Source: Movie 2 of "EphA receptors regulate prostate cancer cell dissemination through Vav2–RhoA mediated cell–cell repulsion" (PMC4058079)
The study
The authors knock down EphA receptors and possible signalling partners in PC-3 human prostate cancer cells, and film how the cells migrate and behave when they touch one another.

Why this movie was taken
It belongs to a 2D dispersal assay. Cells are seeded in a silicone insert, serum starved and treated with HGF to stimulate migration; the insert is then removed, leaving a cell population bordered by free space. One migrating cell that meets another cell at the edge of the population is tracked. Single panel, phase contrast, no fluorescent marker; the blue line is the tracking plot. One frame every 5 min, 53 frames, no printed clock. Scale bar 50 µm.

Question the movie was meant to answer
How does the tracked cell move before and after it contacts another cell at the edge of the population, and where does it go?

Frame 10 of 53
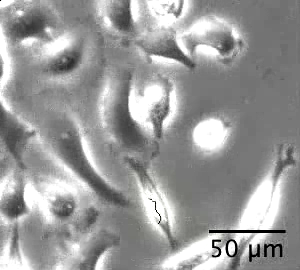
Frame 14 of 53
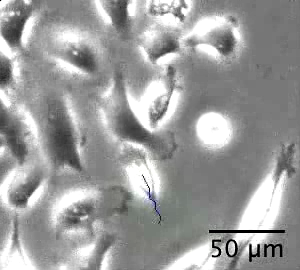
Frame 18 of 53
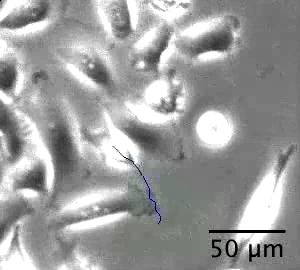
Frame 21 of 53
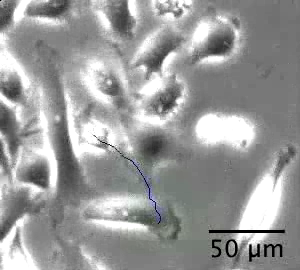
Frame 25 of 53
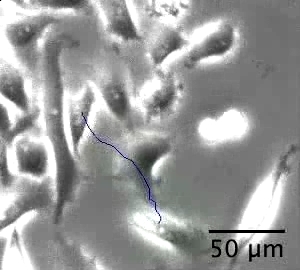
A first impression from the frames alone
Mitosis-like rounding and two-lobed division ends in one mass. Seen: the cell becomes a smooth sphere, is two-lobed by frame 20, lengthens into a narrow-waisted pair with processes at both poles (frames 27-34), then draws into one compact bright mass over frames 35-36. From there to the end it behaves as one body, with a single ragged process late on. No second daughter leaves. Established: cytokinesis needs RhoA, and furrows can regress to give binucleate cells. Inference: this may be failed cytokinesis, or two daughters still bridged and stacked. If EphA2 and EphA4 were depleted, a link between Eph signalling and completion of division is worth asking about, but one event cannot support it.

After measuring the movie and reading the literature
Dividing cell seems to merge back into one
In one event, a prostate cancer cell rounds up, becomes two lobes joined by a waist, and about 70-75 minutes later the waist widens and everything draws back into one body, as expected if a division failed, although glare and the lack of a nuclear marker mean two stacked daughters cannot be ruled out.

The decisive tests cannot be run here. No nuclear or membrane label shows anaphase, two nuclei or one cytoplasm, and no control division exists for comparison. What follows rests on one event in one of six movies.

The cell sits alone in free space at the edge of a PC-3 population. Fig. 1G, lower row, labelled EphA2 + EphA4 siRNA, shows the same field with the white sphere, so the culture is the double knockdown. Whether this individual cell was depleted is unknown.

The observation holds. The cell pulls in its edges from frame 3, is a smooth sphere of about 25 µm over frames 11-19, and elongates abruptly between frames 19 and 20. A notch on both sides is clear by frames 25-26, and both poles spread by frames 27-28. The waist narrows to 10-11.5 µm, half the lobe width, at frames 31-33; the phase halo makes this an overestimate. It then widens to 14 and 17 µm at frames 34 and 35, and one pole retracts 32 µm in ten minutes, leaving one compact mass at frame 36. The field does not jump and no frame is repeated.

The simplest biology is a mitosis whose furrow regressed late, leaving a presumed binucleate cell. I put this at about 55%. The main rival, about 32%, is two daughters still joined or touching, one recoiling onto the other. Several measurements favour the rival: the mass stays indented at frames 36 and 40, narrows to the width of one lobe at frames 48-49, and returns to two-lobed area at frames 52-53, with a bright strip beside it. Phase contrast cannot decide, because the interior is saturated and the mass lies against the image edge when the movie ends.

Nothing connects the event to Eph loss. Of five other movies, two control siRNA, one RhoA siRNA and two drug-series, none contains a scorable division. There is no rate and no evidence about cause.

The paper studies repulsion and migration. I found no mention or count of division in the text, in Figs 1, 2 and 5, or in the supplement; Figs 3, 4 and 6 were not opened. Furrow regression with binucleation is well described, after TGFβ and through misregulated RhoA. EphA2 already has a mitotic role: its knockdown is reported to delay M phase through Ephexin4 and RhoG, without failed cytokinesis in the passages read. What is left as new is one unlabelled example.

This is a real event, probably an ordinary failed division, and a weak prompt for counting binucleate cells after Eph knockdown.

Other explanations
1) Two daughters still joined or touching, one recoiling onto or beside the other, about 32%. Seen for: 32 µm retraction in 10 min; both ends had spread as separate poles; waist/lobe 0.64 and 0.70 at frames 36 and 40; area back to two-lobed values and a bright strip at frames 51-53. Against: no internal boundary visible at frames 37-45 (but the interior is saturated); waist fills before collapse. 2) Completed division with a daughter lost or hidden beyond the right edge, about 7%. For: mask within about 8 px of the edge from frame 38. Against: it was 12-17 px clear at frames 36-37, when already single; nothing seen leaving. 3) No mitosis: migratory rounding, elongation and tail retraction, about 5%. For: a control PC-3 cell rounds briefly (other7 frames 4-5) and PC-3 cells retract. Against: smooth isolated sphere for nine frames, then an abrupt symmetrical two-lobed change. 4) Splice, drift or compression artefact, under 1%: static scale bar, continuous field.

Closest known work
Nearest for the gene: PMC11758948 (opened, passages). It states that EphA2 knockdown delays M-phase progression, rescued by active RhoG, and worsens blebbing under low cytochalasin B, through EphA2-Ephexin4-RhoG. Same: EphA2 loss affects mitosis and the cortex. Differs: M-phase delay; for Ephexin4, misaligned chromosomes before anaphase; no cytokinesis failure in the passages read. Nearest for the event: PMC5125678 (opened, passages): TGFβ1 causes furrow regression and binucleate hepatocytes by time-lapse; same morphology, other cell and trigger. PMC5192218 (opened, passages): p120-catenin loss misregulates RhoA in cytokinesis and gives binucleate cells; same presumed outcome and a RhoA link, but other gene and strong membrane oscillations not seen here. PMC6702736 (opened, passages): bridge regression in cells detached then re-adhered; different cause. PMC11090133 (not opened, abstract): late cytokinetic regression in human hepatocytes. What is left as new: only one unlabelled, probable example in an EphA2+EphA4 knockdown culture of PC-3. No EphA2/EphA4 cytokinesis-failure paper surfaced in checks, which search only open titles and abstracts.

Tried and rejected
Looked for completed divisions as a control in this movie and five others; none usable. Tried to see nuclei or a septum by stretching the bright range; the interior is saturated. Slab-volume proxy dropped as a test because halo changes it by tens of percent between adjacent frames; for the record it is 6,700-10,000 µm³ at frames 36-49 against 5,600-8,800 for the rounded cell at frames 5-19 and 8,400-14,200 while two-lobed, so it overlaps both, and it rises to 11,000-12,500 at frames 52-53. Debris-patch drift estimate discarded as unreliable; scale bar and left field used instead. Splicing rejected.

